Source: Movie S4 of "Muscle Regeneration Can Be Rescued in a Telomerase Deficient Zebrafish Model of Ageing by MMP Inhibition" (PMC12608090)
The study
The authors injure trunk muscle of living, anaesthetised zebrafish larvae with a sharpened tungsten needle. They film muscle stem cells (muSCs) in wild types and in telomerase-deficient tert mutants, used as a model of accelerated ageing, and test the roles of matrix metalloproteinases and macrophages.

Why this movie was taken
It is the macrophage-ablation condition, in a tert mutant. Macrophages expressing nitroreductase-mCherry (fms:mCherry) are ablated with 5 mM metronidazole, started 24 h before injury and continued afterwards. The greyscale signal should be pax7a:egfp, marking muSCs and cells derived from them; no macrophage channel is evident. Single panel, with a slanted crop probably around the injured myotome; the injury site is not marked. Movies were made as maximum-intensity projections, drift-corrected and manually cropped. The printed clock (hours post injury, hpi) runs from 06:40 to 21:40, in 10 frames, about 100 min apart if evenly spaced. Scale bar 50 µm.

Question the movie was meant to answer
How do the position, shape and movement of pax7a:egfp cells in injured tert mutant muscle change over time when macrophages have been ablated?

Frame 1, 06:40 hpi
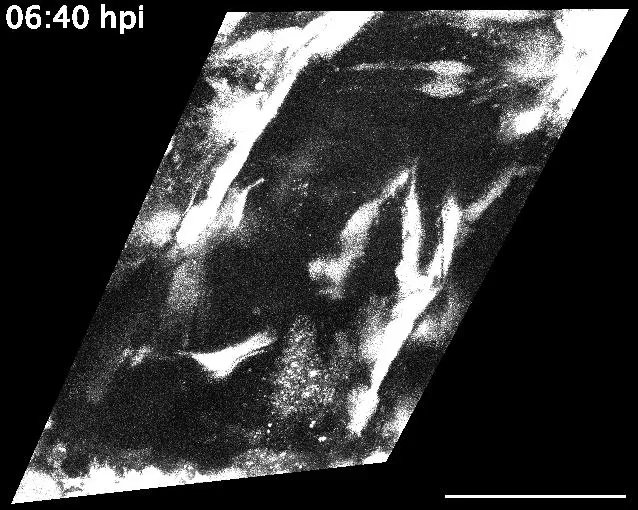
Zebrafish trunk muscle is built from repeated myotomes, blocks of long fibres anchored at connective-tissue borders, the myosepta. Pax7-expressing muSCs are known from other work to rest largely along these borders and between fibres. After injury they activate, move through the extracellular matrix to damaged fibres, divide, and fuse into new muscle. Macrophages normally clear debris and supply signals and matrix-remodelling proteases that shape this response. Here the tert mutant provides an aged-like setting, and metronidazole kills nitroreductase-expressing macrophages, so the film probes how muSCs behave with little macrophage input; the ablation itself cannot be checked in this channel.

By 06:40 hpi some pax7a:egfp cells already have shapes consistent with activation. Bright cells line the slanted sides of the myotome, probably along the myosepta, and those on one side are branched and overlap too closely to count. Inside the block, an elongated cell roughly 40 µm long has a lobed end and a tapered end that meets, at least in projection, the tip of a neighbouring process. Another extends thin arms from a triangular body. Further off, at the end of the block away from a row of rounded border cells, a slender cell trails a long fine process. The dark interior is probably unlabelled or damaged fibres, and the grainy patch could be debris or out-of-focus signal. pax7a:GFP also marks xanthophores, a pigment cell (PMC4920144), so not every bright cell is certainly a muSC. One frame cannot show movement.

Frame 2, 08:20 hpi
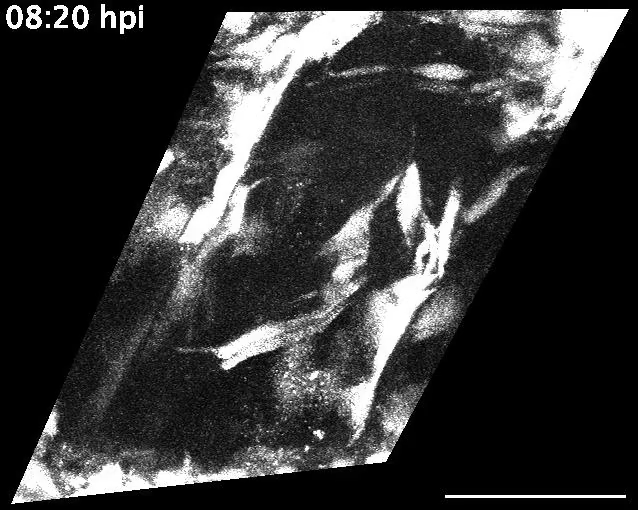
The pax7a:egfp cells are remodelling their shapes within the damaged muscle more than travelling through it, so protrusive activity continues under macrophage-ablation treatment. The formerly triangular cell has become a straight bar, keeping a thin trailing arm while a fainter extension reaches about 30 µm toward the elongated cell. That cell keeps its tapered tip in place, but its lobed end has spread into a broad, ragged sheet that now overlaps the extension. Actin-driven protrusion, with adhesion to matrix or fibre surfaces, probably drives this; the projection cannot distinguish contact from overlap, and fusion is not shown.

Near the myoseptum, what looked like a process of the branched cell is now a separate spindle, while several fine fingers project from the remaining body. The spindle may be a distinct cell that pulled away, or a daughter cell, but no division was caught. Most border cells stay put.

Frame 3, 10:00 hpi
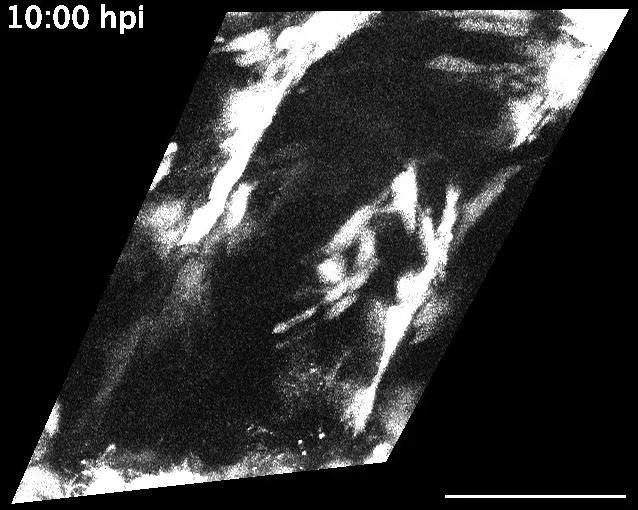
The bar-shaped cell now appears to have moved rather than only reshaped: its bulk has left the far interior and its rear lies about 20–30 µm closer to the elongated cell, along the path its extension had laid out. This fits mesenchymal-style migration, in which a process anchors ahead and actomyosin contraction pulls the body after it; a thin, straight tail still trails behind. With macrophages targeted for ablation, directed movement therefore still seems possible, although 100 min gaps make the cell's identity an inference.

Where the two cells meet, the ragged sheet has given way to slender strands around a dark gap, with a compact bright body about 7 µm across. The strands may wrap a fibre or debris, and the compact body could be a rounded cell, but neither division nor fusion is shown.

The spindle stays separate from the border cell, supporting its being a distinct cell, and now has a side arm toward the elongated cell. The border cell has gathered its fine fingers into one thick arm beside the arm it already had. The grainy patch has lost about half its signal while hazy cell signal beside the opposite myoseptum holds nearly steady, so clearance or a local change in depth explains it better than general bleaching.

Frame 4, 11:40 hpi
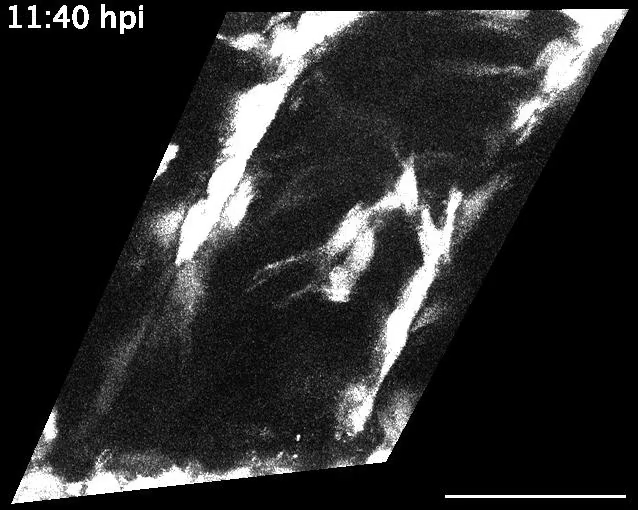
The pax7a:egfp cells inside the myotome are retracting one set of processes and building another while their bodies stay near the previous site, so the migration seen earlier has given way to local remodelling. The straight trailing tail is gone, and the slender strands have thickened into two stout lobes around a narrowing dark gap. This suggests cytoplasm drawn back into the cell bodies, which weakens the idea that the strands were wrapping a fibre. The compact body is no longer distinct and may have joined the lower lobe; that could be overlap, respreading or fusion.

New thin, curved processes, the longest about 25 µm, now reach into the unlabelled interior, probably probing matrix or fibre surfaces. The spindle's side arm has thickened and appears continuous with this cluster, suggesting adhesion, though projection cannot prove contact. From the spindle's tip, two very faint filaments now fan out: one bends some 35 µm toward the opposite myoseptum, the other curves along its own side. This cell therefore seems to explore both borders at once.

The border cell keeps its two arms but has a smoother, slimmer body, so it remains anchored. The grainy patch has largely faded, through either clearance or a focal change. The slender cell at the far end of the block has also nearly vanished; it may have left the imaged depth, drawn back to the border, lost label or died.

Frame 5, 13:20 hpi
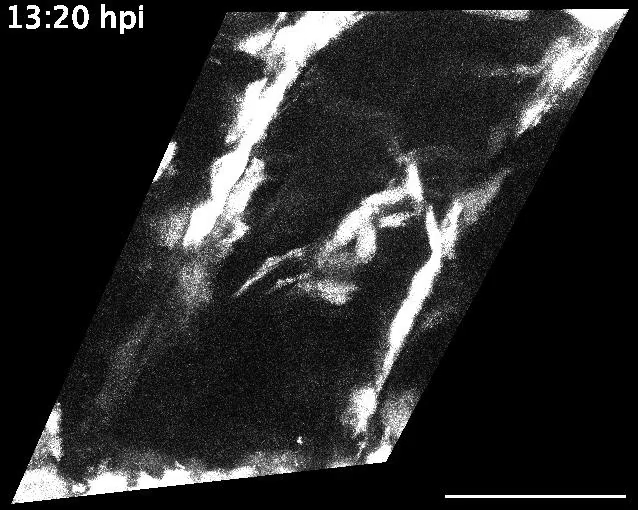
The pax7a:egfp cells in the interior keep extending in place, and the cluster is loosening into separate parts. The process reaching into the unlabelled interior has thickened, while its tip has advanced only a few micrometres. It has therefore been stabilised and filled with cytoplasm, probably by adhesion to matrix or a fibre surface, but the cell bodies have not followed it.

The lower lobe has shortened, leaving a dimmer, flattened patch joined to the second process. This patch is probably a distinct cell spreading thinly, or a part nearly pinched off, which makes the fusion suggested at 11:40 less likely. The bridge to the spindle has become a broad, continuous band, and a short parallel finger now lies beside it, consistent with sustained adhesion, though still only in projection.

A cell beside the opposite myoseptum has grown a ragged, lobed edge toward the interior, possibly beginning to activate. The anchored border cell is slimmer but has not moved. Macrophage-ablation treatment has not stopped protrusion, yet there is little net migration over this interval.

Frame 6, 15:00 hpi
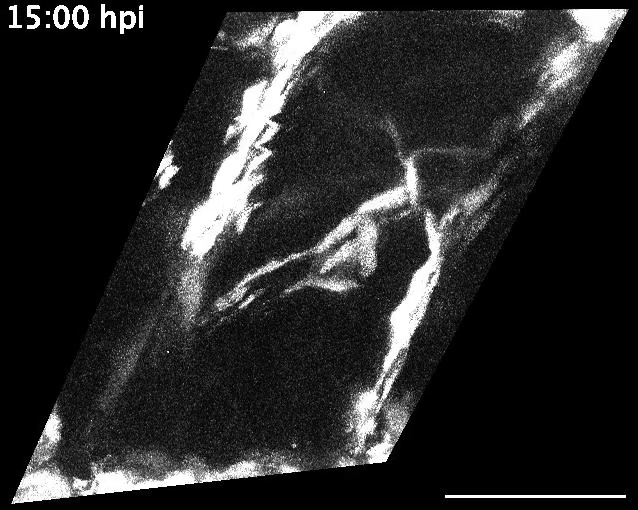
The interior pax7a:egfp cells are elongating across the myotome. The process that had stalled has become a continuous strand with the upper cell body, together spanning about 60 µm, and its tip lies some 6 µm further toward the opposite myoseptum. Elongation in the direction of existing fibres is known for pax7a:egfp cells at zebrafish muscle wounds (PMC4548158), and guidance along fibres or leftover matrix could produce it. Early myocyte elongation could look similar, and fusion is not shown. Regular saw-tooth outlines along the opposite border suggest that the larva moved during this scan, so the strand's split tip and the parallel threads beyond it may be repeats of one process.

Cytoplasm has probably shifted into this strand, because the body beside it is slimmer and the lower lobe is now a thin, angular sheet. The flattened patch has narrowed into a tapered sliver, which favours a separate cell, though it still touches the sheet.

The spindle stays in place while both filaments from its tip become clearer. The one on its own side has straightened and now reaches about 25 µm; the other still bends toward the opposite myoseptum. No cell visibly leaves either border. Under macrophage-ablation treatment, cells are extending their reach more than relocating.

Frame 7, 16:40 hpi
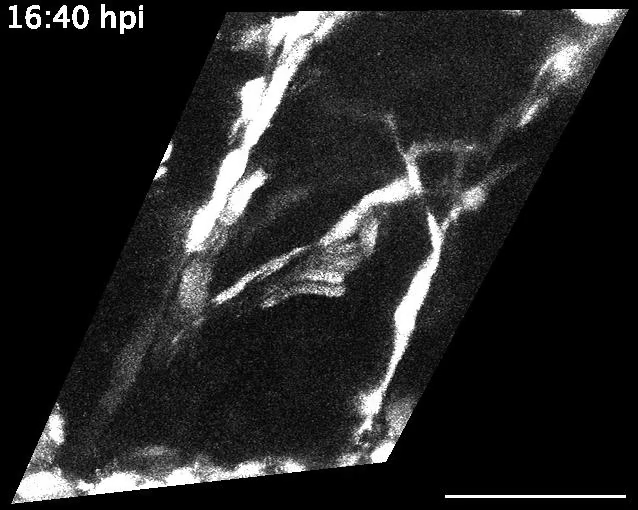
The interior pax7a:egfp cells are spreading rather than advancing. The long strand still reaches toward the opposite myoseptum, but its tip is almost where it was, now single and smooth, and its middle has thinned where it leaves the thicker upper body. The lower sheet has flattened into a faint, ridged fan that meets the sliver, now shifted about 5 µm in the strand's direction. This fits a thin lamella spreading along matrix or fibre surfaces, but the sliver's separate identity is less certain and fusion is not shown.

The opposite border has a smooth outline, with no cell leaving it. A smooth, elongated cell or process about 16 µm long lies just ahead of the strand's tip beside that border; a hazy patch has marked this place since the start, at similar brightness, so it is probably a resident cell rather than an arrival.

The spindle keeps both filaments, and a faint branch now links the one on its own side with the border cell's arm, at least in projection. That arm carries a compact swelling, either gathered cytoplasm or another cell. Under macrophage-ablation treatment, processes persist but cell bodies hardly relocate.

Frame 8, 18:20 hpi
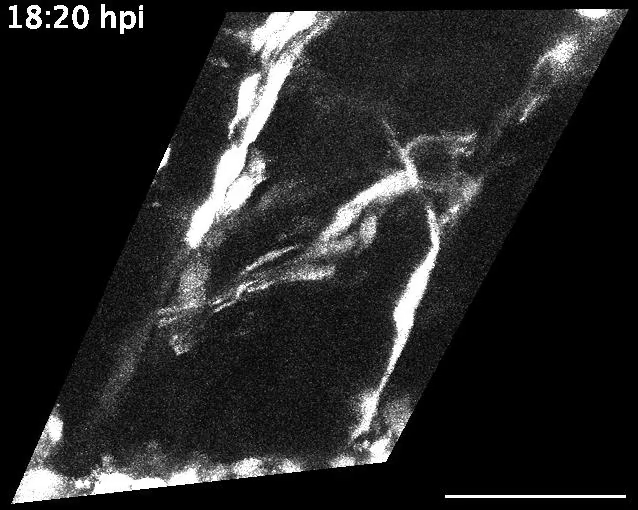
The interior pax7a:egfp cells have resumed reaching across the myotome, while their bodies stay put. Fine, nearly parallel threads now extend about 15 µm past the strand's old tip and overlap the smooth cell beside the opposite myoseptum. This fits protrusion along a shared fibre or matrix track, although the stepped outlines suggest some larval movement during scanning and contact is unproven.

The strand has thinned further where it left the upper body and may be separating there; a very fine link or a change in depth could look the same. The sliver has drawn toward the strand and their ends now converge, while the fan between them has shrunk to a small loop by the upper body. Cytoplasm has probably been redistributed from the lamella into longer processes, without evidence of fusion.

The spindle's side filament now forks. The swelling on the border cell's arm has become diffuse, so spreading cytoplasm is likelier than a separate compact cell. Under macrophage-ablation treatment, reach still changes more than position.

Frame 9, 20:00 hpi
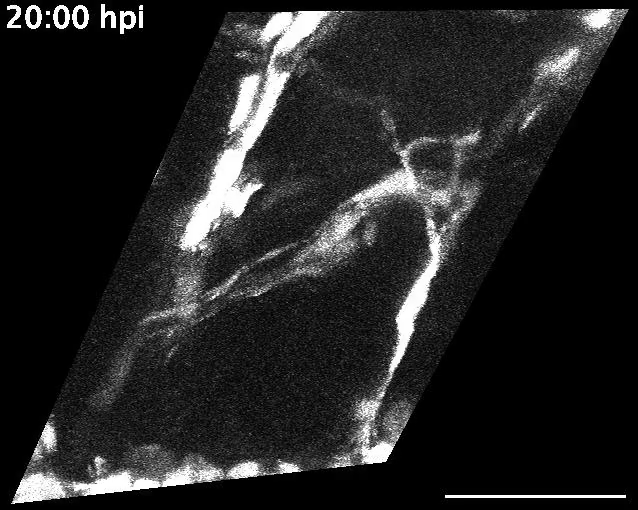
The interior pax7a:egfp cells now form one tapered, apparently continuous bridge across most of the myotome. The strand's link to the upper body has filled in, and the sliver's blunt end has merged into a widening sheet, so separation of the strand now looks unlikely. Respreading or overlapping cells could explain this. So could myocyte elongation or fusion, but no membrane or nuclear marker shows whether they fused.

The bridge has also gained an attachment at its near end: the upper body now reaches about 10 µm past the spindle's base toward the border cell's arms, where only a haze lay before. The chain therefore runs, in projection, from one myoseptum to the other. At the far end it meets a faint band bending along the opposite myoseptum. That band was dimly visible before, so most of it is probably another cell rather than new growth; the smooth cell alongside has dimmed.

The spindle has thinned as its base blends into the upper body, suggesting cytoplasm moved there. The branch between its filament and the border cell's arm has strengthened, closing a clear loop. The border cell body stays anchored and much brighter, which gives no sign of free EGFP sharing despite the apparent contact. Under macrophage-ablation treatment, cells remain connected and elongated with little relocation.

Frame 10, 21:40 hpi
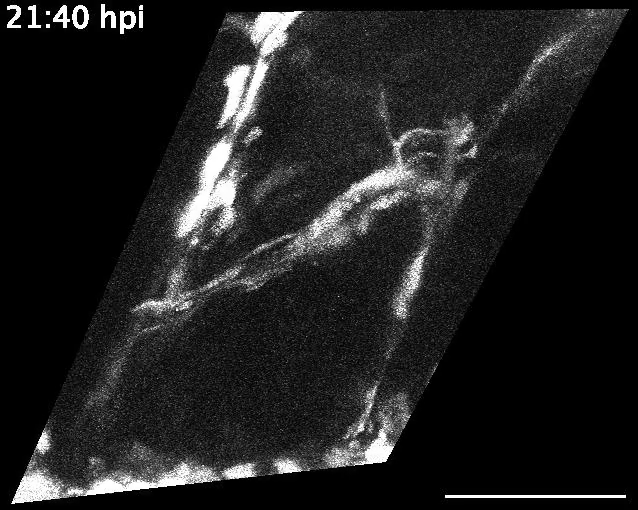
The interior pax7a:egfp cells hold their bridge across the myotome, with little advance at its far end, while their cytoplasm is redistributed. Part of the sheet beneath the upper body has become a thick strand parallel to it, separated by a narrow dark gap. Bundled processes or neighbouring cells on shared matrix could explain this; myocyte elongation is possible, but fusion remains unproven.

The spindle, its loop and its filament toward the opposite myoseptum persist, and lumpy projections now cluster where the loop meets the border cell's arm. A thin process, roughly 40 µm long, runs along the same myoseptum toward them, where separate bright patches lay before, so a cell there has probably elongated. The opposite border cells look narrower and more ragged.

The anchored border cell has dimmed sharply and its arms are faint. The bridge and opposite border have shifted by about 3–4 µm in the same interval, so a change in depth is as likely as thinning, and its brightness no longer sets it clearly apart from the interior cells. After the early shift of one cell, this larva shows persistent protrusion with little relocation under macrophage-ablation treatment; its cause cannot be assigned from this condition alone.

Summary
In zebrafish muscle, Pax7-expressing stem cells sit along myosepta and between fibres; after injury they activate, migrate, divide and fuse into new muscle, normally with macrophage help. In this tert mutant under macrophage-ablation treatment, pax7a:egfp cells were already branched or elongated at 06:40 hpi, along the myosepta and within the myotome. By 10:00 an interior cell had probably moved 20–30 µm toward a neighbour, trailing a thin tail. From 11:40 that tail was gone, and cell bodies largely stayed put while processes grew, retracted and regrew; a spindle-shaped cell kept thin filaments toward both myosepta. By 15:00 a strand and cell body together spanned about 60 µm; its link thinned at 18:20, when fine threads reached past its tip. At 20:00–21:40 the cells formed a tapered, apparently continuous bridge across most of the myotome, whose near end had also reached the border cell's arms. That border cell stayed anchored throughout but looked thin and faint by 21:40. The film establishes no division or fusion, and the bridge could be adhering cells, elongating myocytes or an early fibre.

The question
Partly answered. Position changed mainly early, between 06:40 and 10:00, when one interior cell appeared to relocate; afterwards interior bodies stayed close to one site and border cells remained along the myosepta. In other zebrafish larvae, too, most muSC migration to injury is over by 15 hpi (PMC10508982), so late immobility alone does not indicate a defect. Shape changed throughout, from separate triangular and lobed cells (06:40), through strands around a gap (10:00), to a long strand with a thin sheet (15:00) and a bridge (20:00–21:40). Movement was therefore mostly extension and retraction of processes. Gaps of about 100 min and projection make cell identities uncertain. In the study's film of a tert mutant without ablation, a strand of about 80 µm also crossed much of the myotome by about 20 hpi, so such a strand is not peculiar to ablation. One larva per condition, without a macrophage channel, cannot show whether ablation or tert loss caused this behaviour.

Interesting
First, the interior cells built a bridge roughly 85 µm long that spans most of the myotome by 20:00 and persists at 21:40. It could be a nascent fibre or cells sharing a matrix track: pax7a-only cells can start new fibres (PMC4920144), yet no labelled fibres were found after small wounds (PMC4548158). The elongation is clear, its identity uncertain. Membrane and nuclear reporters, with myosin staining, would distinguish these.

Second, a branch of the spindle's filament seems to meet the border cell's arm, faintly from 16:40 and clearly at 20:00, when the upper body reaches the same arm; lumpy projections cluster there at 21:40. This could be stable adhesion anchoring interior cells to the myoseptum, or mere overlap. I have low to moderate confidence. Unprojected stacks, cadherin imaging and laser cutting of the filament would test it.

Third, the grainy signal within the myotome halved between 08:20 and 10:00, had largely faded by 11:40 and was gone by 15:00, despite the ablation treatment. General bleaching is unlikely, because hazy cell signal nearby held nearly steady over that time. If the grains were debris, surviving macrophages, neutrophils or other cells may have cleared them; a focal change remains plausible. Confidence is low. Labelling dying fibres and phagocytes, with ablation verified, would test it.

